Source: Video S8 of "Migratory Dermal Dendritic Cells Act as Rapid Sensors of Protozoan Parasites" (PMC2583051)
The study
The authors use intravital two-photon microscopy in the ear skin of living, anaesthetised mice to film dendritic cells of the epidermis and dermis, in normal skin and after exposure to the protozoan parasite Leishmania major or other stimuli.

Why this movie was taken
It is a close view of dermal dendritic cells in skin containing parasites. The mouse is CD11c-YFP, so dendritic cells carry cytoplasmic YFP (yellow). The parasites are L. major Friedlin strain promastigotes expressing DsRed2 (LmjF-DsRed2, red), injected into the dermis; the usual dose was 1–2×10^5 in 1.5 µl of saline. Single panel; each frame is a maximum projection of a 24 µm stack. The clock (hh:mm:ss) runs from 0 to 15 min over 31 frames, so about 30 s apart. Clock zero is the start of the clip; the time since injection is not stated for this movie. Scale bar 12 µm.

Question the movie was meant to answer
How do dermal dendritic cells behave, in shape and movement, when L. major parasites are nearby, and do the cells and parasites interact?

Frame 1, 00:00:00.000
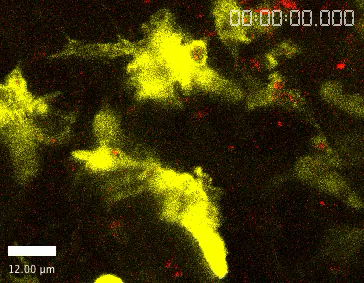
Dermal dendritic cells are the skin's resident sentinels: they crawl through the collagen matrix, sample it with pseudopods and take up particles, and some later carry antigen to the draining lymph node. In the CD11c-YFP mouse, YFP fills their cytoplasm, so it outlines their processes and leaves membrane-bound compartments dark. *L. major* promastigotes, the flagellated form a sand fly deposits, carry DsRed2 and need to enter phagocytes to survive as amastigotes. The movie asks whether dendritic cells near parasites change shape or movement, and whether they capture them.

At clock zero the dendritic cells are already spread and polarised, though a single frame cannot show whether they are moving. The upper cell has a broad, lobed body and a slender process about 20 µm long. The lower one is stretched over nearly 50 µm, from a thick, blunt end to a thin arm with a swollen tip; the tip could belong to a second, overlapping cell. Uptake has probably begun: on the upper cell's flank, a rim of YFP cytoplasm encircles a hole about 3 µm wide that contains DsRed2 signal, as expected of a parasite in a phagosome or a closing cup. Other DsRed2 spots lie between cells or over processes, including one beside the lower cell's swollen tip and one on the swollen end of a thin process beyond the upper cell. Because depth is collapsed, overlap alone does not prove contact, and the smallest spots could be debris or autofluorescence.

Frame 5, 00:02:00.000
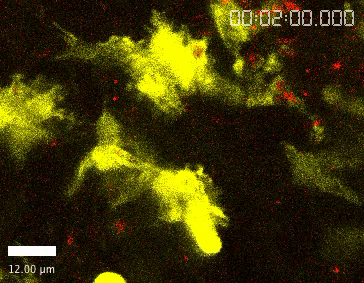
The dendritic cells remodel quickly while their bodies stay nearly in place, so this is probing and contraction more than crawling. The lower cell draws in its thick, blunt end by about 6 µm, fastest in the last 30 s, as expected if actomyosin is pulling in a trailing end or spent process. Its swollen tip stays put: the short spike withdraws and a thin arm about 10 µm long reaches out in a new direction by 01:30, presumably driven by actin assembly.

The upper cell thickens the base of its process and forks its end, while lobes on its lower margin briefly enclose a gap and then fill it. The DsRed2 particle on its flank stays in its pocket throughout, and the rim merges more with the body. That favours a held or internalised parasite over chance overlap, though closure is not proven.

On the thin process beyond this cell, a DsRed2 parasite moves about 6 µm inward in small steps, passing from the outer to the inner side of the process's swollen end while the swelling itself hardly moves. The process is probably carrying it along its surface or inside, because retraction of the tip would have moved both together; the parasite moving by itself is possible. Elsewhere, DsRed2 spots appear and vanish between frames, so free parasites may be swimming or changing depth; 30 s sampling cannot link those.

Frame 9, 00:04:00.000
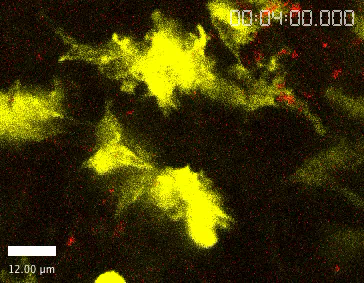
The dendritic cells keep probing from nearly fixed bodies, building and discarding processes within a minute or two. The lower cell's thin arm, about 10 µm long at 02:00, is fully withdrawn by 03:30, while its blunt end retreats only about 2 µm more. The upper cell sends up a finger beside its captured particle, branches its left-hand process, and gathers its frilled lower margin into a narrower spike. A hole about 3 µm wide, nearly enclosed there at 03:30, contains no DsRed2 and reopens, so it is probably a fold between protrusions.

The particle on the upper cell's flank fades from 03:00 and is undetectable by 04:00. YFP over it brightens toward saturation in the same minutes, so cytoplasm has probably closed over the parasite and masks it, but release is possible; digestion this fast is unlikely. On the thin process beyond this cell, the same parasite travels about 4 µm further inward by 03:30, and by 04:00 its separate signal has almost merged with a cluster that stays put. It has now covered about 10 µm at roughly 3 µm/min along the line of the process, whose tip has not retracted with it. Promastigotes in liquid culture swim at around 20–30 µm/s (measured in *L. mexicana*, PMC8238501), so this slow, process-guided path favours transport by the dendritic cell over free swimming.

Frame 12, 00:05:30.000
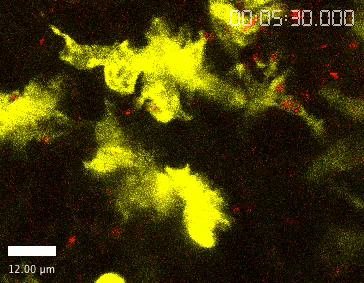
The upper dendritic cell now appears to engulf a DsRed2 parasite, in the clearest capture sequence so far. Its lower spike bends and lengthens by 05:00, when a DsRed2 particle about 3 µm across, not evident there before, sits in the spike's concave side. Within the next 30 s, cytoplasm swells into a lobe about 9 µm wide around it. The particle barely moves, so the cell comes to the parasite, probably as an actin-driven phagocytic cup. The reduced DsRed2 signal lies in a dim pocket within the YFP, but a sealed phagosome is not proven. Another spot about 7 µm away remains outside.

Beside it, the same cell rounds up a second lobe, about 8 µm wide, with small holes lacking clear DsRed2. These may be macropinosomes or gaps between folded ruffles. The cluster along the far process stays put, favouring attachment, while the lower cell's blunt end has largely stopped retracting.

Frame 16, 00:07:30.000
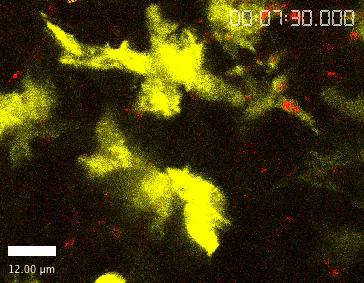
The upper dendritic cell seems to close its cup around the parasite, then lose sight of it. At 06:30 a YFP rim encircles an elongated pocket about 5 µm long with the DsRed2 particle inside, which strengthens the case for capture; it is still there at 07:00. By 07:30 bright cytoplasm fills the spot and DsRed2 is undetectable. Collapse of the lobe over an internalised parasite would explain this, but a new DsRed2 spot lies at the lobe's margin, about 5 µm from the pocket, so escape or another parasite's arrival remains possible. It is not the spot that had stayed outside the lobe, which is still in its old place at 07:30.

The neighbouring lobe is absorbed into the body, mostly between 06:00 and 06:30, making it probably a transient ruffle. The cell meanwhile extends its left arm and upper finger by 3–4 µm each, so retraction and growth run together. The lower cell's blunt end reverses too, creeping outward by about 2 µm.

On the far process, the DsRed2 cluster stays attached and brightens, perhaps by shifting depth. A nearby branch shortens and rounds around its own spot, possibly another uptake attempt.

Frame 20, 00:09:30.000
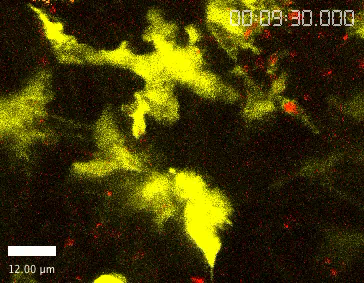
The upper dendritic cell appears to pursue a parasite that stayed free. The DsRed2 particle just outside the lobe moves about 6–7 µm further from the cell body. From 08:00 the lobe's margin narrows into a finger about 3 µm wide, whose tip follows it at roughly 4 µm/min, a speed consistent with actin-driven protrusion. The tip touches the particle by 09:00, and at 09:30 only weak DsRed2 remains there. This could be partial engulfment, but the finger may also be pushing the particle, or it may be swimming or changing depth.

As the lobe dims, no DsRed2 reappears where the pocket was. That weakens my earlier reading that the cup had closed, so the parasite may have escaped and be the one now followed. The parasite that had stayed outside is the other candidate: its signal almost vanishes from 08:00 as the lobe's edge spreads over its place.

On the upper cell's flank, by contrast, DsRed2 returns at 09:00 within about 1 µm of the particle lost at 04:00, as the YFP over it dims. Masking of a parasite still held by the cell is the simplest explanation, although a different parasite there is possible.

The lower cell's blunt end advances about 3 µm, tapers and sends out a filopodium-like thread of several micrometres, with a newly visible DsRed2 spot nearby. Targeting is uncertain. The cluster on the far process compacts but stays attached.

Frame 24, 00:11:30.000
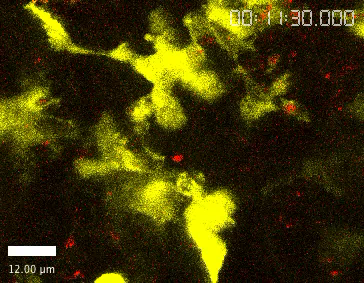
The upper dendritic cell keeps pursuing what is probably the same parasite, so my suggested partial engulfment at 09:30 now looks wrong. The finger bends sharply and thins as its tip advances about 3 µm per 30 s, faster than before. The DsRed2 particle moves ahead of it, first about 6 µm, then 3 and 1.5 µm. Its signal is smeared at 10:00, as a motile promastigote's might be, but steps this short mean it is hindered, perhaps by collagen, or pushed. The tip reaches or nearly touches it at 11:00. By 11:30 the thread has dimmed and drawn back, leaving a roughly 2 µm gap, while its base rounds into a knob. The cell is probably withdrawing a failed reach, though the thread may be leaving the imaged depth. Below the far process, a curved DsRed2 trail about 8 µm long appears at 10:00 only, as expected of a free parasite swimming past during the scan.

The same cell's left arm thins from about 4 to 1 µm mid-length, presumably as cytoplasm shifts along it. The lower cell now shifts as a whole: its blunt end advances at least 4 µm to the edge of the view, and its opposite margin follows by 2–3 µm. At that trailing margin, near the pursued parasite, a vesicle-like ring about 4 µm wide opens without clear DsRed2, possibly macropinosomes or ruffles folded as the body pulls away.

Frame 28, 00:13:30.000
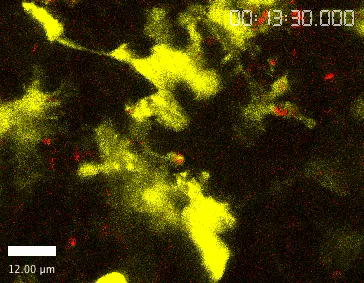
The dendritic cell renews its reach and now appears to capture the parasite, so my reading at 11:30 of a failed, withdrawing process was premature. The thread pauses about 2 µm short at 12:00, then its tip swells into a roughly 3 µm bulb that nearly touches the DsRed2 particle by 12:30. Contact follows at 13:00, and by 13:30 YFP overlaps much of the particle. The parasite barely moves throughout, so the process comes to it. Actin assembly and cytoplasm flowing into the tip probably build a small phagocytic cup, although collapsed depth leaves adhesion without engulfment possible. The thread's faint stalk makes its link to the upper cell less certain.

The ring at the lower cell's upper end breaks up into small knobs, favouring folded ruffles over stable vesicles. On the far process, the DsRed2 cluster dims, then reappears elongated about 2–3 µm further inward, still associated. At the tip of the upper cell's left lobe, a DsRed2 spot, faint since 11:00, brightens within about 1 µm of where a parasite sat outside the cell until 07:30. The lobe has probably grown onto that parasite, which leaves the one lost from the pocket as the likelier target of the pursuit.

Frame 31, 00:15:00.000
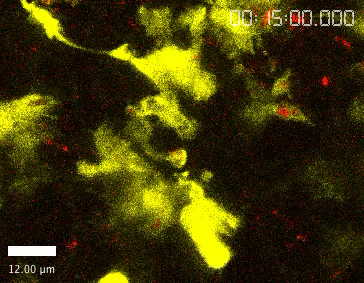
The dendritic cell keeps building its process tip, but its hold on the parasite becomes less certain. The YFP bulb grows from about 3 to 4.5 µm while the DsRed2 signal shifts about 2 µm to its upper rim and shrinks to a weak patch. YFP masking alone does not explain the loss, because the bulb is rarely saturated and DsRed2 showed clearly through its YFP at 13:30. The parasite may be wrapped and moving out of the imaged depth, losing its fluorescence, or slipping off the tip. The stalk now forms a visible arc back toward the upper cell's left lobe, strengthening the link I doubted at 13:30. That lobe keeps its own DsRed2 spot throughout, favouring attachment, while the neighbouring lobe extends about 3 µm.

The lower cell's blunt end resumes retracting, pulling in about 3 µm and rounding, at a pace that slows slightly from over 1 to under 1 µm per 30 s, as a cleft deepens beside a finger on its flank. The DsRed2 cluster on the far process stays associated. Across the clip, the dendritic cells mostly reach parasites with mobile processes while their bodies shift by no more than about 5 µm; digestion and migration lie beyond these 15 minutes.

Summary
Dermal dendritic cells act as anchored samplers: actin assembly probably drives their protrusions, actomyosin pulls processes back, and cups can enclose particles. Over 15 minutes, the upper cell's body shifts only a few micrometres while its processes remodel within one or two minutes. At 00:00 its YFP cytoplasm already encircles a DsRed2 parasite; the signal is lost by 04:00 as bright YFP covers it and returns at the same place from 09:00, so the parasite was probably held throughout. On the far process, a second parasite moves about 10 µm inward by 04:00, at roughly 3 µm/min, and joins a DsRed2 cluster that stays associated to the end. From 05:00 to 07:00 a lobe forms a pocket around another particle, which probably escapes by 07:30. A finger then follows a DsRed2 particle, probably the same parasite, from 08:00 to 11:00, falls back at 11:30, and reaches it again by 13:00. At 15:00 a YFP bulb fills its place and only a weak DsRed2 patch remains on the rim. The lower cell retracts its blunt end by about 8 µm by 04:00, re-extends from 06:00 to the frame edge by 11:30 as its body shifts about 5 µm, and partly retracts again by 15:00.

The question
The movie answers partly. Dendritic cells near parasites are highly dynamic in shape but nearly stationary in body, and they do interact with parasites. The best evidence is the YFP-rimmed particle at 00:00 and its return at 09:00, the inward transport along the far process from 00:00 to 04:00, the pocket at 05:30–07:00, and the reach and overlap at 12:30–13:30. The far-process cluster supports lasting association. Completed uptake is not proven: depth is collapsed, saturated YFP can mask DsRed2, the 06:30 pocket probably failed, and the last target's DsRed2 faded without clear enclosure. The movie has no uninfected comparison or pre-injection period, so it cannot show that parasites caused this probing or stopped the cells crawling. In the study's film of dermal dendritic cells in apparently untreated skin (Video S3), two cells travel more than a body length in 15 minutes while another hardly moves; arrest near parasites would fit, but one field each cannot establish it.

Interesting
1. The process bends and follows a retreating particle (08:00–13:30). The cell may sense a parasite-derived or local cue, or may push the particle by chance. Confidence in following is moderate; in guidance, low. Fast volumetric imaging with motile parasites, killed parasites and beads, with and without Gαi blockade, would test this.

2. The upper cell's left arm fills and lengthens, then thins to about 1 µm mid-length while a thick distal portion persists (07:30–15:00). Cytoplasm may be moving outward before relocation or fragmentation, or a second cell may overlap. The thinning is clear; its meaning is uncertain. Longer imaging with nuclear and membrane labels would distinguish these.

3. The lower cell's blunt end alternates retraction and extension, and its body shifts back and forth with little net travel. This could be contractile cycling that samples the matrix. Confidence in the reversal is high, in rhythm low. Longer recordings with an F-actin reporter, collagen imaging and myosin II inhibition would test it.

4. The far-process parasite travels inward while the process tip does not retract with it (00:00–04:00). The cell may carry it on rearward-flowing membrane or in a vesicle, or the parasite may move itself. Confidence in the movement is high, in its cause low. Membrane and F-actin labels with immobile parasites would separate these.

